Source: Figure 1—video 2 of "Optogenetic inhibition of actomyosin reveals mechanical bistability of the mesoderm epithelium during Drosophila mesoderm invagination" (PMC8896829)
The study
The authors built a light-controlled tool, Opto-Rho1DN, to block Rho1, an upstream activator of myosin, in living Drosophila embryos, and used it to ask when actomyosin contractility is needed as the ventral tissue folds inward.

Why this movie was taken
It is part of testing the tool. The embryo is at early gastrulation, during apical constriction. It expresses untagged CIBNpm (a plasma membrane anchor), CRY2-Rho1DN-mCherry (green; dominant negative Rho1, designed to bind the anchor under blue light) and Sqh-GFP (magenta; myosin regulatory light chain). The 488 nm light that excites GFP also activates the tool; 488 and 561 nm alternate. Single merged panel, spinning disk confocal, 60x objective; five slices 0.5 µm apart, 3.46 s per stack. Clock in min:s, ending at 02:59. Full camera field about 169 by 94 µm; whether this movie is cropped is not stated.

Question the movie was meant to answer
Does myosin at the apical cortex of the ventral cells change after blue light activation of Opto-Rho1DN, and if so, how and how soon?

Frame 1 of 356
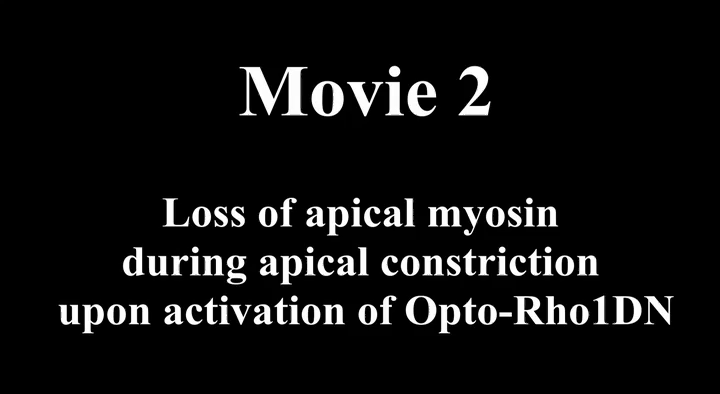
Ventral cells of the early Drosophila embryo are about to fold inward to form the mesoderm. Earlier work shows how they begin: Twist and Snail switch on signals that recruit RhoGEF2 to the apical surface, where it loads Rho1 with GTP. Active Rho1 drives actin assembly through the formin Diaphanous and, through Rho kinase, phosphorylation of the myosin regulatory light chain (Sqh). Myosin II then gathers in a medioapical actin meshwork, which pulls on adherens junctions and shrinks each apex. Because Rho-pathway signalling and phosphatase activity constantly oppose each other, apical myosin should persist only while Rho1 stays active.

The experiment tests that dependence. Blue light should make CRY2 bind CIBNpm, bringing dominant negative Rho1 to the plasma membrane, where it probably ties up the RhoGEFs that activate endogenous Rho1. Sqh-GFP reports where myosin is, though not its force directly. Since imaging GFP also triggers the tool, any untouched state can last only for the first moments of recording.

This opening card shows no tissue, so the embryo's state cannot yet be judged; the background places it in apical constriction. The card's "loss of apical myosin" is the authors' conclusion, still to be checked against the cells.

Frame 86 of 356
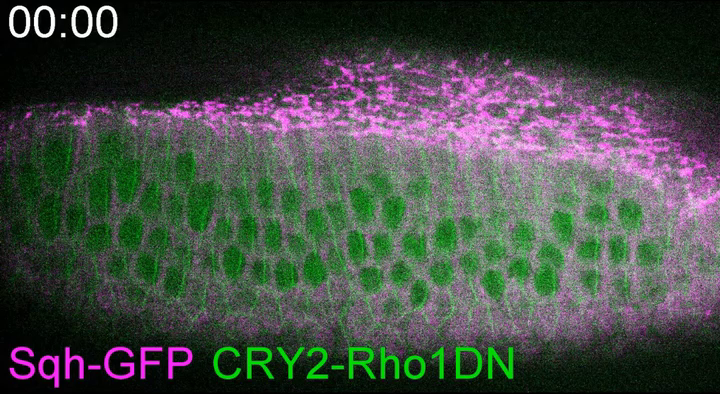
At time zero the ventral cells still have strong apical myosin, so Rho1 signalling has evidently been active up to now. Sqh-GFP forms dense clusters and short strands across the apical surface, with only diffuse signal in the cytoplasm below. Many strands run along the tissue's length and seem to join into a network spanning neighbouring cells, as expected of a supracellular meshwork that pulls mainly along the anterior–posterior axis. The view is oblique, showing both the apical surface and the columnar cell bodies. The nuclei sit well below most apices, consistent with constriction pushing cell contents basally.

CRY2-Rho1DN fills the nuclei, probably because CRY2 tends to accumulate there, away from its membrane anchor. It also outlines the lateral membranes faintly, so some is already bound. That could be rapid capture during the first blue exposure or slight earlier activation; a single time point cannot distinguish them. Either way, myosin has not yet visibly collapsed.

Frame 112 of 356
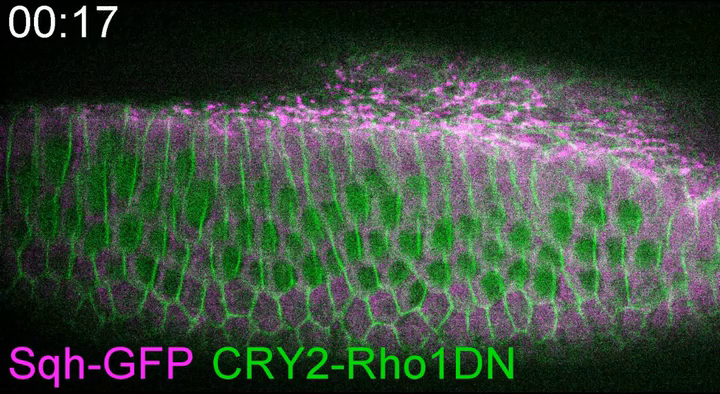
Blue light is pulling CRY2-Rho1DN out of the cytoplasm onto the plasma membrane, and apical myosin has begun to fall within seconds. Lateral membranes and basal cell outlines sharpen by 3–6 s as the cytoplasmic haze clears, so the faint outlines at time zero were probably capture already under way. Nuclei remain filled, presumably because that pool must first leave through nuclear pores.

Apical Sqh-GFP changes little at first, then thins from about 10 s. By 17 s the clusters are smaller and sparser, with wider gaps between the remaining strands. Cytoplasmic Sqh-GFP persists, so bleaching alone is an unlikely explanation. The short lag fits a chain of steps: with Rho1 activation blocked, Rho kinase activity probably drops, phosphatase dephosphorylates the light chain, and myosin leaves the cortex without being replaced.

The cells have not yet lost their pull. Up to 17 s the apices still draw together along the tissue by about 1–2%, while the basal ends hardly move. Enough of the network probably survives to keep constricting, so myosin loss begins before the tissue relaxes.

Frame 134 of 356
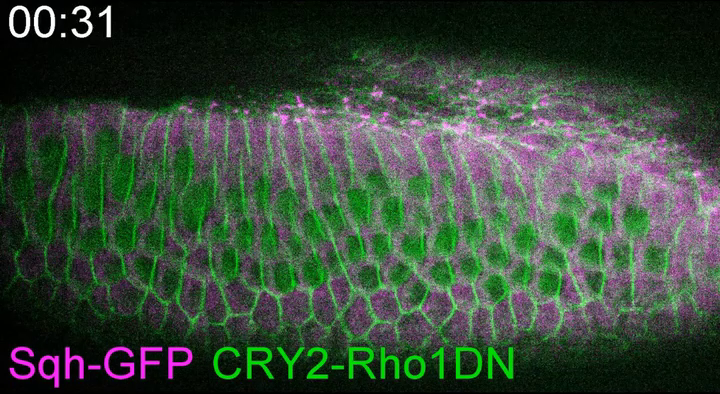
With Rho1 activation blocked, the ventral cells are losing the connected apical myosin network they need to pull, and the tissue starts to give way. Between 17 and 31 s, Sqh-GFP strands shorten and break into isolated clusters, most of which fade where they sit. CRY2-Rho1DN-marked membranes now show between them. Cytoplasmic Sqh-GFP stays strong, consistent with release of myosin from the cortex rather than destruction. The last bright clusters may be dense assemblies that disassemble slowly, or sites where some Rho kinase activity lingers.

Cell movement reverses as the network breaks up. The apices stop drawing together at about 20 s and begin to spread apart along the tissue, taking nuclei and basal ends with them; the stretch is about 1–2% by 31 s. Some lateral membranes bend near their apical ends, and neighbouring apices look broader and rounder. This is probably recoil as apical tension drops, since other work places the main tension in this tissue along the furrow's length (PMC5440693). A tilting surface could add to the apparent broadening of single apices. Nuclei still hold CRY2-Rho1DN, so that pool is not needed for the block.

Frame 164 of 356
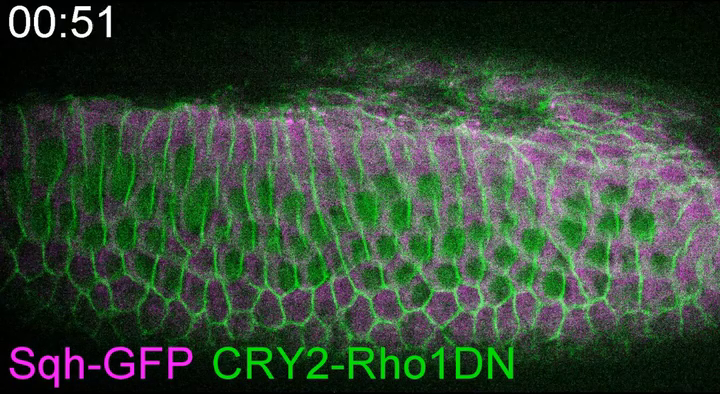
The ventral cells have now lost nearly all their clustered apical myosin, so their contractile network has effectively been dismantled within about 50 s. The clusters left at 31 s mostly fade by 41–44 s, and only a few specks remain along the apical margin at 51 s. Even the densest assemblies therefore depend on continued Rho1 activation and were slower to come apart rather than protected. Sqh-GFP still fills the cytoplasm, as expected if myosin has been released from the cortex.

The tissue recoils most clearly in this interval. From 31 to 51 s the apical ends of the cells spread apart along the tissue by a further 3–4%, nuclei by about 2% and basal ends by about 1%. That gradient places the released tension mainly at the apical surface, and the cell bodies follow it. CRY2-Rho1DN also outlines broad apical profiles filled with diffuse Sqh-GFP where narrow, crowded ones had been, probably because cytoplasmic pressure and stretched neighbours are no longer opposed by apical pull. A dark gap widens between the nearer and farther apices; this may be the surface changing shape or leaving the imaged slices, so expansion across the tissue remains uncertain.

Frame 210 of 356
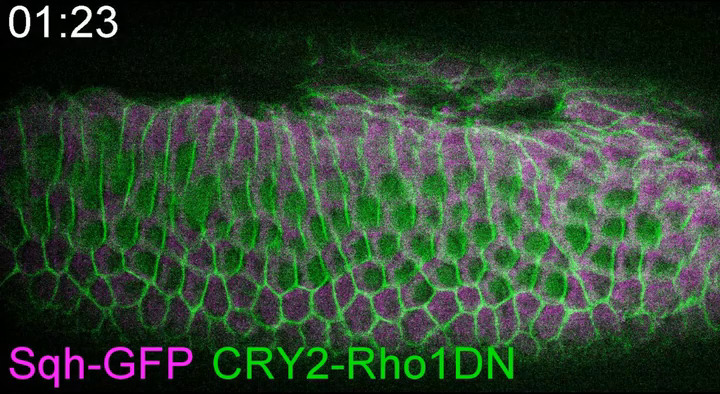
The ventral cells have passed from losing apical myosin to living without it, and their apices are relaxing. The last Sqh-GFP specks along the apical margin fade by about 65 s, and no new clusters form through 83 s. Continued light therefore appears to hold Rho1 activation below what is needed to rebuild the network, while diffuse Sqh-GFP remains in the cytoplasm.

The recoil is slowing. From 51 to 83 s the apical ends of the cells spread along the tissue by only about 2% more, nuclei by about 1%, and basal ends scarcely at all. This decelerating stretch, strongest apically, is what a viscous, elastic tissue would do after its apical tension is released.

The apical edge also becomes more scalloped as individual apices bulge into domes, most clearly where the columnar cells are seen side-on. Cytoplasmic pressure probably pushes out a cortex that no longer pulls flat, with membranes still anchored at the junctions between domes. The local dip beside these domes and the persistent dark gap could reflect surface folding or tissue leaving the imaged slices, so neither measures relaxation reliably.

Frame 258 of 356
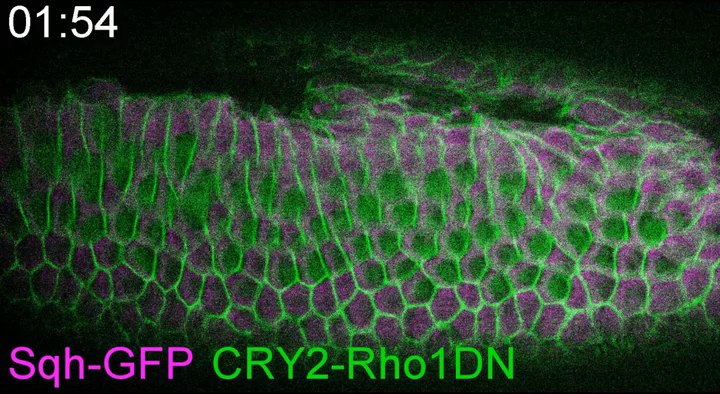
The ventral cells stay in the myosin-depleted state, which suggests that the continuing blue exposure keeps Rho1 activation too low for the contractile network to recover. From 83 to 114 s, Sqh-GFP rebuilds no apical clusters or strands. The few tiny specks near the surface are isolated and never join up, while diffuse Sqh-GFP still fills the cytoplasm. CRY2-Rho1DN remains on lateral and basal membranes, so the block is still in place.

The apical surface is nearing the end of its recoil, spreading only about 1–2% more along the tissue. Domed apices persist, and some beside the dark gap become clearer, rounded, lens-shaped profiles, consistent with a slack cortex yielding to cytoplasmic pressure. The dip deepens slightly and the gap lengthens between nearer and farther apices.

Away from the gap, whole columns of cells now shift outward, apices, nuclei and basal outlines together, by about 1–2 µm. Because all levels move alike, this is tissue movement or drift through the thin imaged volume rather than cells lengthening, and it makes the deepening dip weak evidence of further relaxation. The cells keep their columnar form without the apical network, probably through adhesion, microtubules and confinement by neighbours.

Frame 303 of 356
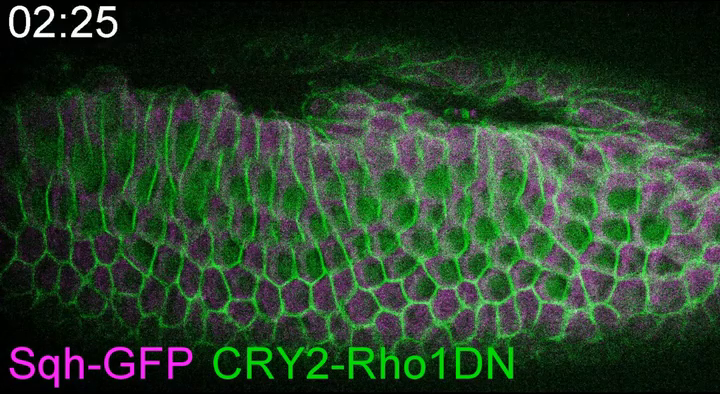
The ventral cells have settled into a nearly steady, myosin-depleted state, which suggests that continued blue light still holds Rho1 activation below what the network needs to reform. From 1:54 to 2:25, Sqh-GFP builds no apical clusters or strands but remains diffuse in the cytoplasm, while CRY2-Rho1DN stays on the lateral and basal membranes.

The apical surface has stopped spreading along the tissue, so the recoil appears complete. The domes persist, and lateral membranes near the gap still curve together toward the surface, so losing apical myosin does not quickly erase the cells' bent, wedge-like arrangement. Adhesion and neighbouring cells probably help hold it. Cell columns away from the gap continue to shift outward as whole units by about 1 µm, with nuclei and basal outlines moving along, so tissue movement or drift goes on without a change in cell length.

A short row of small, rounded bodies becomes clearer in the gap from about 2:08, showing both markers as neighbouring spots. They may be membrane blebs or shed fragments beyond the apical surface. The earlier specks here could be the same material, so they are weak evidence for residual cortical myosin.

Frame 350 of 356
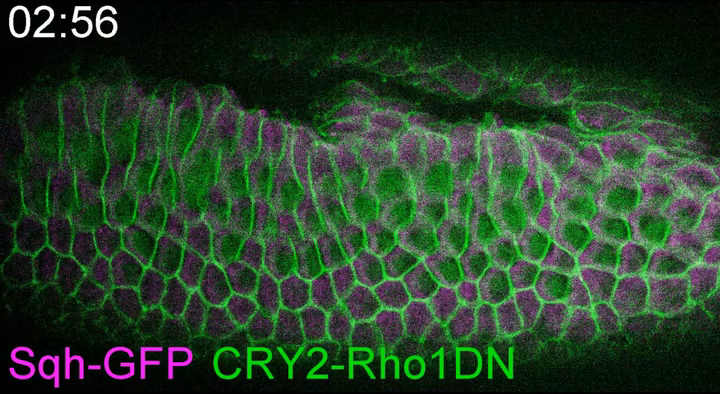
The ventral cells remain without an apical contractile network almost to the end of the movie. From 2:25 to 2:56, Sqh-GFP forms no clusters or strands but stays diffuse in the cytoplasm, while CRY2-Rho1DN still marks the membranes and fills the nuclei. The sequence therefore answers the question: apical myosin thins from about 10 s, is nearly gone by 50 s and does not return under continued blue light. That speed fits rapid myosin turnover that needs constant Rho1 activation, although this movie includes no embryo without the tool and no dark recovery.

The apical surface no longer spreads along the tissue, but cell columns away from the gap move outward by a further 1–2 µm as whole units, bringing more basal outlines into view. Apices beside the gap stay rounded, and the gap opens further, so this too may come from tissue movement or drift rather than relaxation. Its small bodies shrink and are gone by about 2:46, favouring loose or transient material over stable cortical myosin; a small membrane protrusion then grows from the apical margin nearby. The cells keep their columnar, partly wedge-like form. No new inward folding is evident in this thin optical volume, though a shallow groove could persist.

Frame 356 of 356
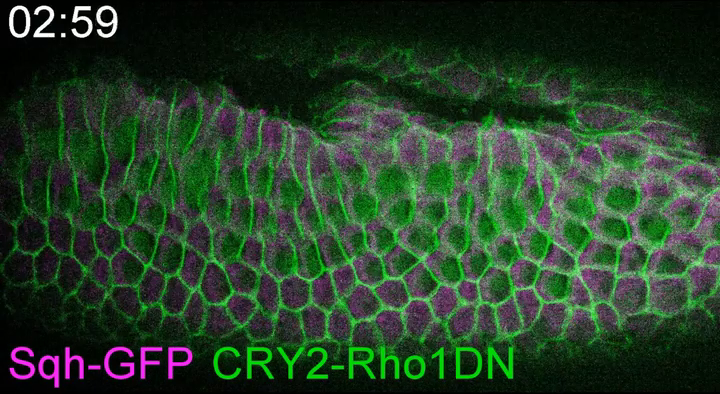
The ventral cells do not visibly change in this last 3 s step. Sqh-GFP forms no apical clusters or strands and stays diffuse in the cytoplasm, CRY2-Rho1DN holds its place on the membranes, and the rounded apices, nuclei and cell outlines barely move. The myosin-depleted state therefore lasts to the end of the recording, more than two minutes after the network was dismantled, as expected if each pulse of imaging light renews the Rho1 block.

Nuclei still hold CRY2-Rho1DN after three minutes of light, so slow exit through nuclear pores, suggested earlier, is probably not the whole explanation. Some of this pool may be actively retained there, while the membrane-bound pool is enough to keep myosin off the apical cortex.

The movie ends too soon to show whether these cells could still fold, or whether apical myosin would return in the dark.

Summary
Ventral cells constrict their apices with myosin II that needs ongoing Rho1 signalling through Rho kinase. At 0:00 their apical surface carries a dense Sqh-GFP network. Blue light draws CRY2-Rho1DN onto the plasma membrane by 3–6 s, where it probably ties up Rho1 activators. Apical myosin thins from about 10 s, is about half gone by 20 s, breaks into isolated clusters by 31 s and is nearly gone by 51 s. Diffuse Sqh-GFP remains, dimming by about a third by the end, consistent with myosin release plus gradual bleaching or drift. The tissue's mechanics follow closely. Apices still draw together by 1–2% along the tissue until about 17 s, then reverse and spread by about 5% by 51 s and 8–9% by 1:54, against only 2–3% at the basal ends. Apices also become domed, clearly by 1:23, as expected if cytoplasmic pressure is no longer opposed by cortical pull. Myosin does not return by 2:59. The cells remain columnar, and a dip and gap at the apical surface persist. From about 1:23, columns away from the gap shift outward by roughly 5 µm as whole units, so late changes there cannot be read simply as relaxation.

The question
Yes: apical myosin is lost after light activation. CRY2-Rho1DN reaches the membrane within seconds, Sqh-GFP thins from about 10 s, and clusters are nearly gone by about 50 s, with the last specks fading near 65 s. Frames 86, 112, 134 and 164 show the loss; frames 210–356 show no recovery. The apical recoil from about 20 s shows that tension fell with the myosin. The movie answers clearly what happens and how soon in this embryo. It only partly establishes cause: there is no embryo without the tool, and no pre-light or dark-recovery period. The paper's recruitment movie helps, because there CRY2-Rho1DN outlines no membranes before blue light and begins to do so in the first blue exposure. Persistent cytoplasmic Sqh-GFP argues against bleaching alone, and apices that remain visible without clusters argue against focus drift alone.

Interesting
1. The apical surface changes from shortening to stretching at about 20 s, while many myosin clusters remain. Tension may fail once the network loses its connections, before all its myosin has gone. I am confident in the reversal along the tissue, but not in its exact threshold or in width changes across it. Laser cuts at 10, 20 and 40 s, with full apical outlines, could test this.

2. Nuclei keep CRY2-Rho1DN to the end, although membrane capture takes seconds. This could mean nuclear retention, slow export or continual re-import. Persistence is clear; the mechanism is uncertain. Photobleach the nuclear pool, or compare CRY2-mCherry without Rho1DN or with an added export signal.

3. The apical dip and gap persist, and appear to enlarge, without clustered myosin. Slow relaxation, a residual groove maintained by neighbouring tissue, or drift could explain this. Other work reports that acute loss of contractility relaxes the tissue for most of the lengthening phase, but no longer stops folding near the switch to shortening (PMC9081377). The recoil here suits the earlier stage, but three minutes in one oblique view cannot settle it. Confidence is low. Deep cross-sections could track the groove, with activation at different stages or ablation of lateral tissue.

